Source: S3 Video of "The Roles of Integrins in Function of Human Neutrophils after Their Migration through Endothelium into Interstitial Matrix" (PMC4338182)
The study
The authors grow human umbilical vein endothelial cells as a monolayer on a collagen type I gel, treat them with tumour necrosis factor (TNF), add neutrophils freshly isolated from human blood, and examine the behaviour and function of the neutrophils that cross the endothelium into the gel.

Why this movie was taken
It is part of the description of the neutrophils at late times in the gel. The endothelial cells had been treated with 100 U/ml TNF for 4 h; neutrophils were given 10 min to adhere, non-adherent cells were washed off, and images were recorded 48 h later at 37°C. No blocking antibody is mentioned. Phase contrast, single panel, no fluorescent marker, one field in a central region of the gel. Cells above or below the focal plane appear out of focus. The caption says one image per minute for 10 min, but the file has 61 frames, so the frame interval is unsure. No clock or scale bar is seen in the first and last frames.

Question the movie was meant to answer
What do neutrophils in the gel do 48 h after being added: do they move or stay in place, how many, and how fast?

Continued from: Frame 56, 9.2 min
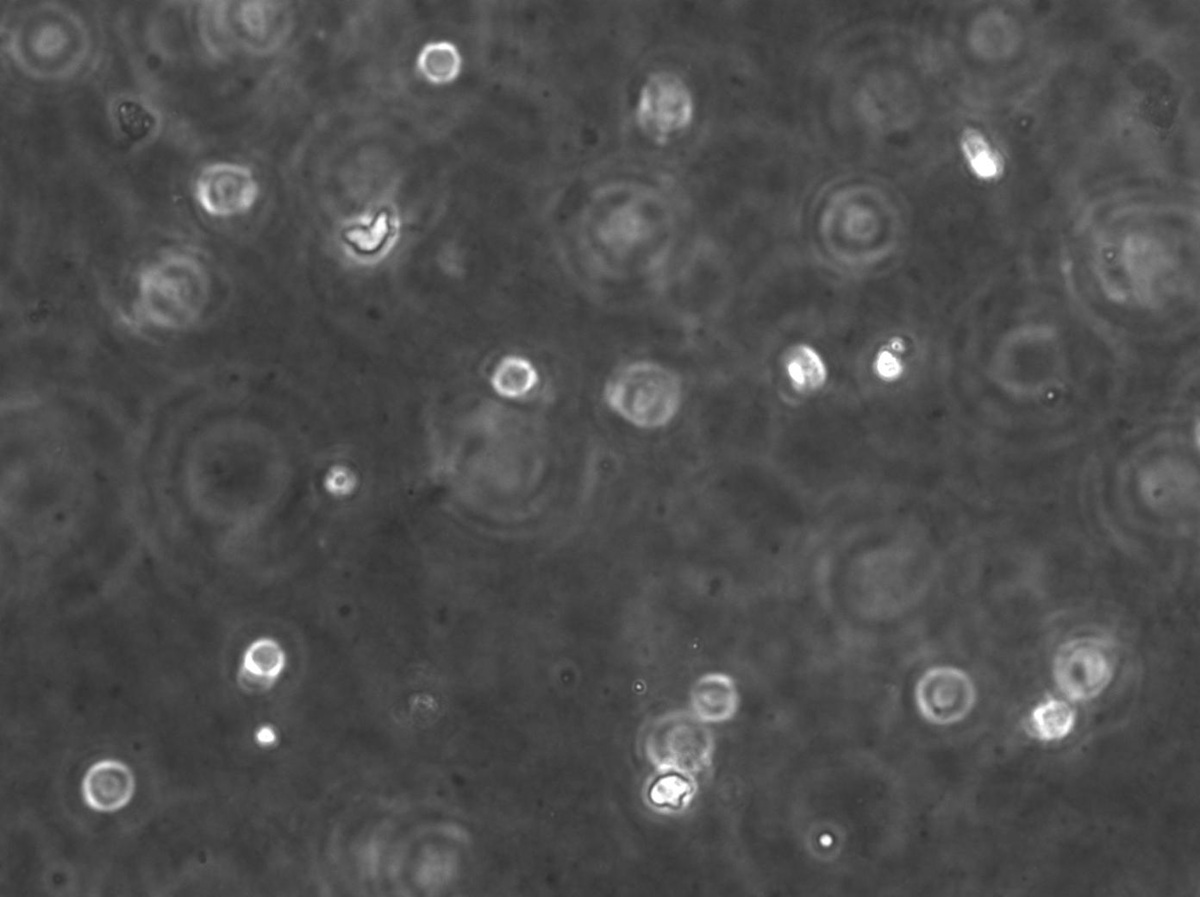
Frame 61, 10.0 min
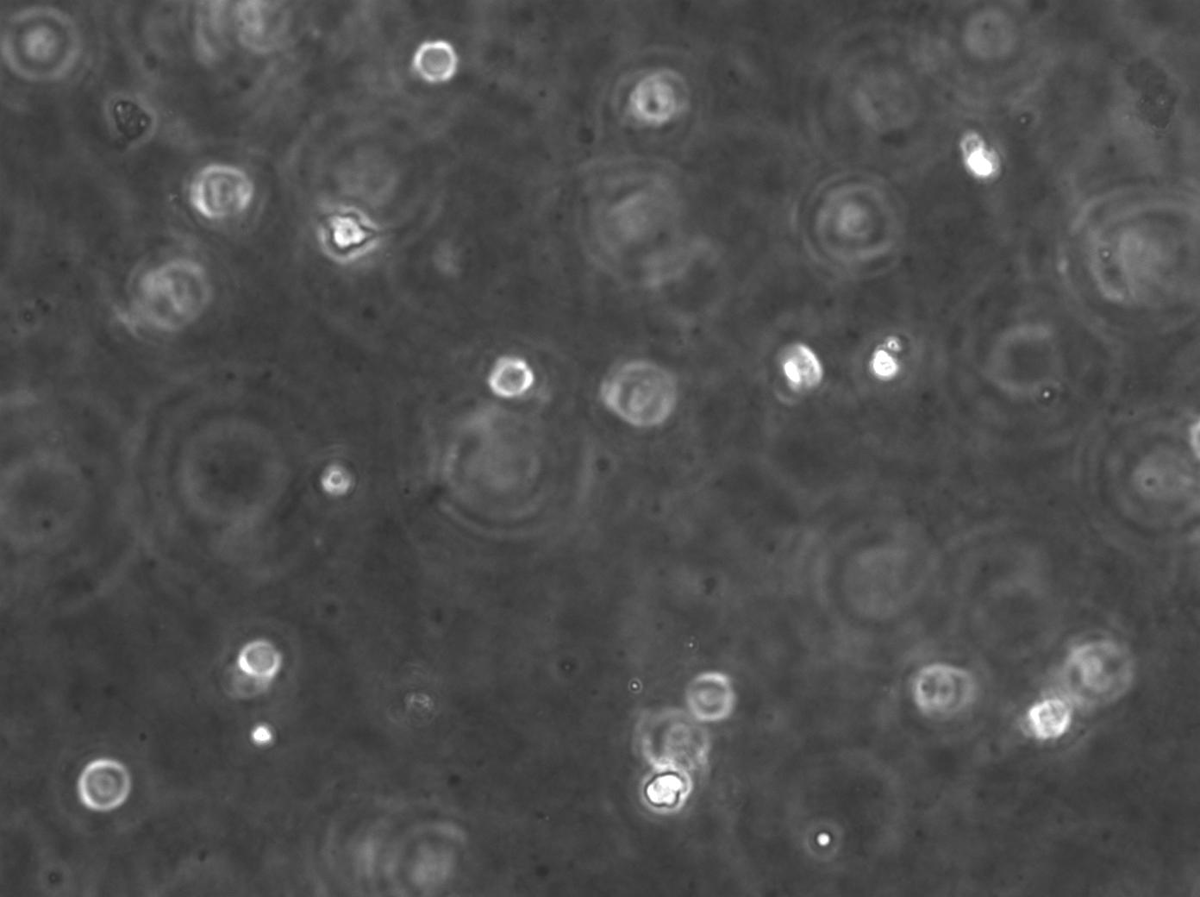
The neutrophils are still switching between rest and motility as the record ends, so the mixed behaviour persists through the whole recording; how long it lasts beyond that is not shown. The strand-linked cell first flattens its forked front into a broad, two-lobed shape, then gathers into a compact body with a pointed rear, about 0.4 diameter further on after drift. Rear actomyosin is probably again collapsing competing lobes. The tapered cell compacts and raises a small lobe without travelling.

The cell near the upper edge draws in its fine tail and rounds up after its burst, advancing only slightly. In the lower gel, the smooth sphere breaks its symmetry once more: its rim becomes lobed and one side spreads into a broad, faint protrusion. The formerly bilobed cell likewise spreads its half-withdrawn lobe again while its body stays put. The formerly folded cell slides about a third of a diameter past the bright cell it abuts, which stays put. A deeper, blurred cell also elongates.

The blebbed pair never responds. So some cells migrate in bursts, some creep slowly, some reshape in place and others stay inert; one field cannot give reliable fractions.

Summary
Neutrophils that crossed TNF-activated endothelium occupy the collagen gel 48 h later as a mixed, switching population. The fast movers probe with protrusions, then empty the old body into the winning one; actin polymerisation in front and myosin contraction behind probably drive this. The strand-linked cell passed its bulk through a constriction (2.7 min), committed to a side arm (4.0 min), branched repeatedly (6.7-9.2 min) and ended compact, about 2.5 cell diameters from its start after drift. The tapered cell advanced at 4.0 min, paused to search, and advanced again at 9.2 min, about 1.8 diameters net. A round cell near the upper edge, angular earlier, broke symmetry before 9.2 min, travelled, then rounded up. Others crept: a round cell in the lower gel covered just over one diameter in small steps. Some reshaped largely in place, such as the Y-shaped cell in the clump, and several, including the two blebbed cells, stayed inert. Viability, integrin use and chemical cues were not tested here.

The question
Partly. Some neutrophils clearly move at 48 h: compare 0.0, 2.7, 5.3 and 10.0 min for the strand-linked cell, and 0.0, 5.3 and 10.0 min for the tapered one. Roughly eight or nine of about twenty sharp or nearly sharp cells ended more than half a diameter from where they began, after drift; about seven of these moved by roughly a diameter or more, and the rest of the twenty reshaped or stayed put. This count is rough, because blurred cells also move and some movement is in depth. Taking 10 µm per cell and the labelled times, the fastest cell averaged about 5 µm/min along its path and 2.5 µm/min net, below the 7 µm/min bursts. Freshly isolated, unstimulated human neutrophils that move in collagen gels average about 0.1 µm/s, or 6 µm/min (PMC4320071), so the labelled times are plausible; frames one minute apart would make speeds six-fold lower. In the study's 24 h movie, also 61 frames, cells rearrange much faster: after 24 frames the bright cell areas overlap by about 11%, against 42% here. If the two were recorded at the same interval, motility has fallen by 48 h, though this compares one field with one field.

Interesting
1. Round neutrophils can resume movement. The upper-edge cell went from smooth sphere to migration and back (7.8-10.0 min), and the round cell in the lower gel crept while it alternated between smooth and wrinkled, so roundness is not proof of death. The switch is clear; its cause is unknown. Combine annexin V with longer tracking, and add a weak fMLP gradient to see which round cells respond.

2. Travel comes in bursts, and gel gaps may set the pace. The strand-linked cell emptied rapidly through a narrow neck (2.7 min), and stalled for about half a minute after its front split (6.7 min), but it also paused while compact (5.3 min), so branching alone does not explain the stops. The shapes are clear; the role of pore size or nuclear passage is a guess. Image a DNA dye with collagen reflection, vary gel density and inhibit myosin.

3. Some cells make contacts, which can be lasting or passing. Clump members stayed together while one reshaped, whereas the folded cell moved up against a bright, inert neighbour (6.7 min) and then slid around it (9.2-10.0 min). This could be uptake or inspection of dying cells, swarming or chance; confidence is low, and contaminating monocytes are possible. Test with cell-type markers, annexin V and a pH-sensitive dye, and compare contact times with randomised positions.

